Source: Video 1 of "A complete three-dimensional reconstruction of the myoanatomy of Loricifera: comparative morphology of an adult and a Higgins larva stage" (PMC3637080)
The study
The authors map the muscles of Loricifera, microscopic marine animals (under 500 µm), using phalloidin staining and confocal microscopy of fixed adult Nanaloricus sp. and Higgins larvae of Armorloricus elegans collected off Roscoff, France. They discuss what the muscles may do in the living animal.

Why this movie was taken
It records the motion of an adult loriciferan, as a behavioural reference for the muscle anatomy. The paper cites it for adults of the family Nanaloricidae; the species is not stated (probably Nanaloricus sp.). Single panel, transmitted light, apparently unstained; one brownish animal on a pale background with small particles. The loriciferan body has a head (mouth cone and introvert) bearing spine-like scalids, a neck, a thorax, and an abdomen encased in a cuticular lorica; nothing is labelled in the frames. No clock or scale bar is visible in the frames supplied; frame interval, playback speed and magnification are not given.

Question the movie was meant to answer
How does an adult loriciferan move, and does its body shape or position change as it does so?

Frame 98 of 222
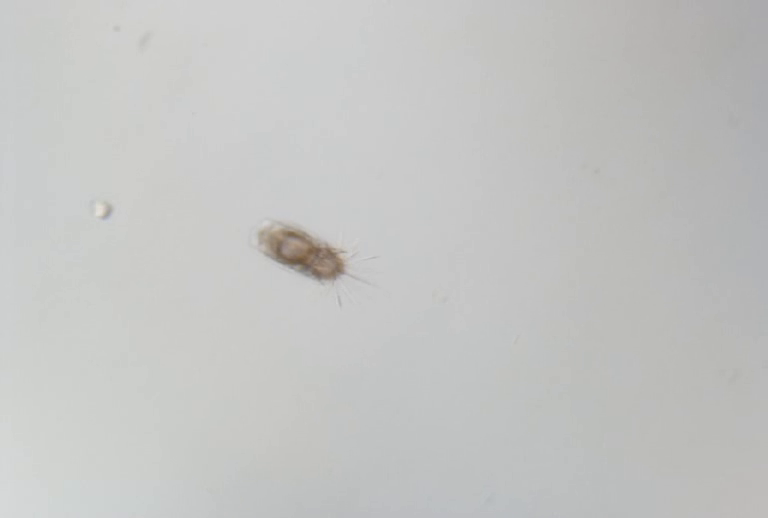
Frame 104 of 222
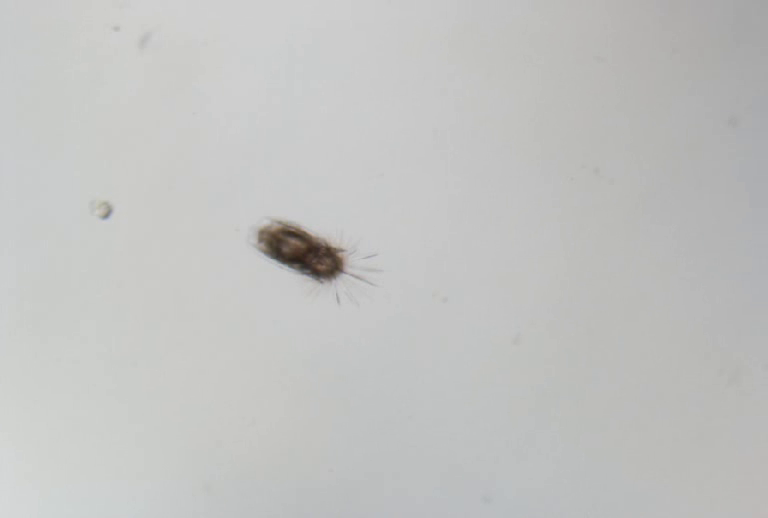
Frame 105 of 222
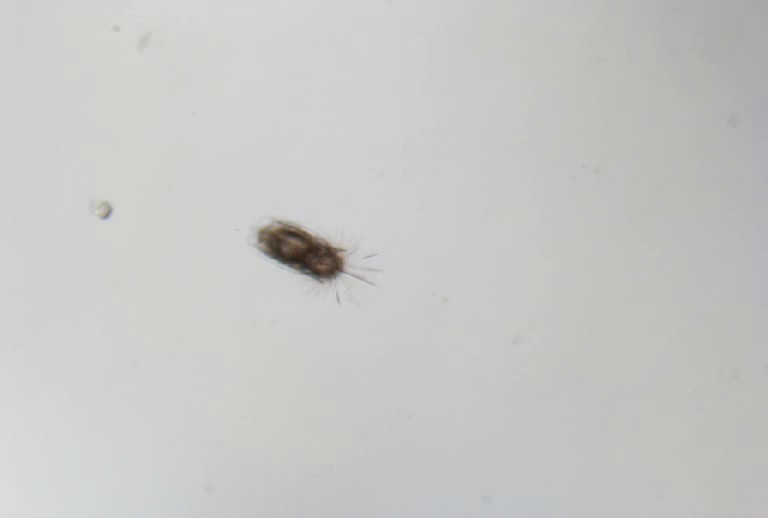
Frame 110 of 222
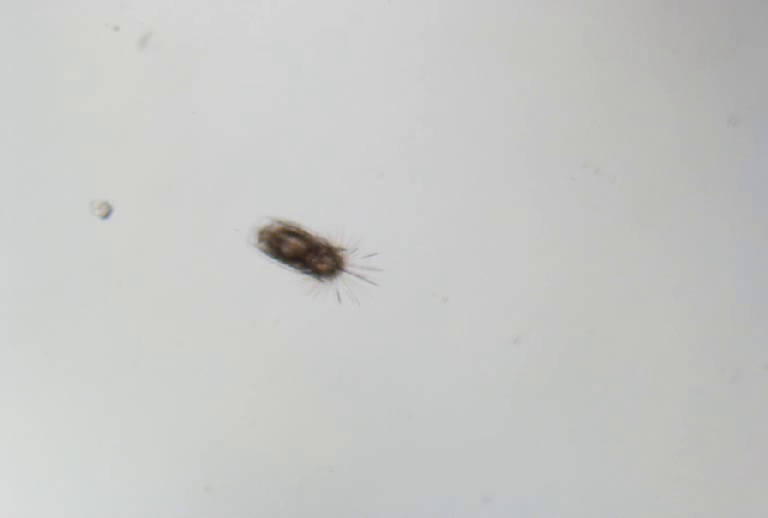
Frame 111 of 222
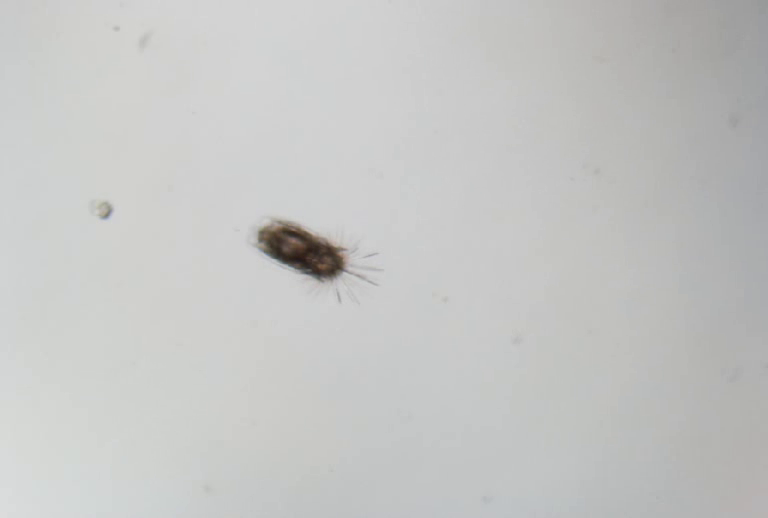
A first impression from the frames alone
Scalid groups seem to move out of phase, and forward motion can start while the long scalids are still bundled. Seen: at frames 146 and 152 the long scalids form a tight forward bundle while short fine spines at its base stand out sideways. At 222 curved appendages project sideways from a head whose main fan has closed. The notes record the rear already moving forward at 90, 146 and 152, before the long fan has spread. At 120 a stout group, another forward group and back-slanted flank spines take different angles at the same moment. Established: loriciferans carry several scalid types in rows. Inference: different rows may be driven separately, with posterior rows pushing while the long anterior ones are folded. That would make this a phased stroke, not a single umbrella-like opening and closing, and could help explain net gain at low Reynolds number. A fast unseen open-close cycle between frames could mimic it.

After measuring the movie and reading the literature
Loriciferan head spines may unfold in order
In five of ten slow-enough jumps of one microscopic animal the body was already moving forward before the long front spines had fully spread, but only two of those had a tight bundle, and the video is too coarse to show whether spines unfold in order or which ones push.

What cannot be shown comes first. The movie has no clock and a stroke passes in one or two frames, so neither the order in which scalid rows open nor the push from any row can be measured. One indirect test of timing had no power. A second, counting sideways spines, did not link them to forward motion.

A loriciferan adult jumps by pulling its spiny head in, which carries it backward, then pushing the head out, which carries it forward. The source paper says this and the tracking agrees: each closing moves the rear of the lorica back about 30 pixels (17 closings) and opening sends it forward.

The postures are partly as described. In frames 90 and 146 a tight bundle of long spines points forward from a rounded, extended head, with fine spines sideways at its base, faint at 90. In 152 and 173 the long fan is already loosening. Frame 222 is different: the head is withdrawn and curved appendages sit at the lorica rim. The companion movie shows the same posture once, at frame 18. These are best read as trichoscalids, which the paper shows pointing backward while all other scalids point forward; they are not evidence of an out-of-phase driving row.

Early motion occurs, but not as a rule. In 5 of 10 closed spells lasting at least two frames, the rear advanced more than 10 pixels before full opening; 2 of 10 did so with a tight bundle. Four advances were 22 to 48 pixels, up to half a body length, against 0.3 pixels of noise. In the other five, almost all forward motion came with opening.

The likeliest account, at about even odds, is that head extension turns out rear rows before front ones. Figure 7 draws such a middle stage. That support is weak: the caption of the similar Figure 6 says scalid positions are merely representative, and the micrograph of a slightly retracted animal in Figure 2 shows many scalids forward. Figures 4 and 5 show retracted animals with scalids forward and add no timing.

The chief rival is undersampling. A hidden beat predicts about 56 pixels; the observed 48 plus or minus 16 fits that and a single stroke alike.

Ordered strokes with backward recovery are measured in copepod nauplii. What is new here is only a count from one animal. High-speed video resolving each row would decide it.

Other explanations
1. Undersampling: a full open-close beat hides between two bundled frames, about 30%. For: strokes close and open within one frame; 145 is motion-blurred. A hidden beat predicts about 56 px total (two forward strokes minus one back); observed 48 +/- 16 px for 10 multi-frame spells, 42 +/- 24 px for 7 single-frame spells. The test cannot separate the two.
2. Independent drive of scalid rows, a true phased stroke, about 10%. For: different angles at 120; intrinsic muscles reported in anterior spinoscalids of other loriciferans. Against: not clearly seen in Nanaloricus sp.; the movie cannot separate drive from mechanical coupling.
3. Projection, rotation or passive drag, about 10%. The body yaws at 152 and an oblique fan could look bundled. Against: the centroid also moves +42, +15, +51 and +39 px at 90, 146, 152 and 173, so it is not rotation alone. Depth is not measured.

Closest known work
PMC3637080 (opened; source, nearest): same back-and-forward jump in the same movie, same scalid types, staged postures; it gives no within-jump timing and credits anterior rows with propulsion. PMC3480368 (opened, passages): copepod nauplii jump with appendages in metachronal order, move backward in recovery and collapse the setal fan, with measured delays; arthropod limbs, not introvert scalids. PMC8099068 (opened, passages): Roscoff Nanaloricus, a live video described as showing stages of body retraction, trichoscalid anatomy; no stroke timing in the passages found, its video not viewed. PMC10565385 (opened, passages): introvert muscles and inversion in scalidophorans; no scalid kinematics. PMC10303694, PMC12334496 (search entries only): metachronal paddling. Left as new: only the count that in 5 of 10 multi-frame closed spells (2 with a tight bundle) one animal advanced before its long scalids were fully open.

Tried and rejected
Lateral spine pixel count as a phase measure went against a link with forward motion: 33, 185, 222 and 244 at advancing frames 90, 146, 152, 173 overlap 204 and 231 at backward-moving frames 172, 182. Outer-fan angular spread reads 9 and 4 degrees at 152 and 173, where the fan is visibly loosening, so it overstates bundling. Hidden-beat distance test: no power. First tracking run failed on memory. Order of opening in Video 2: not resolved.

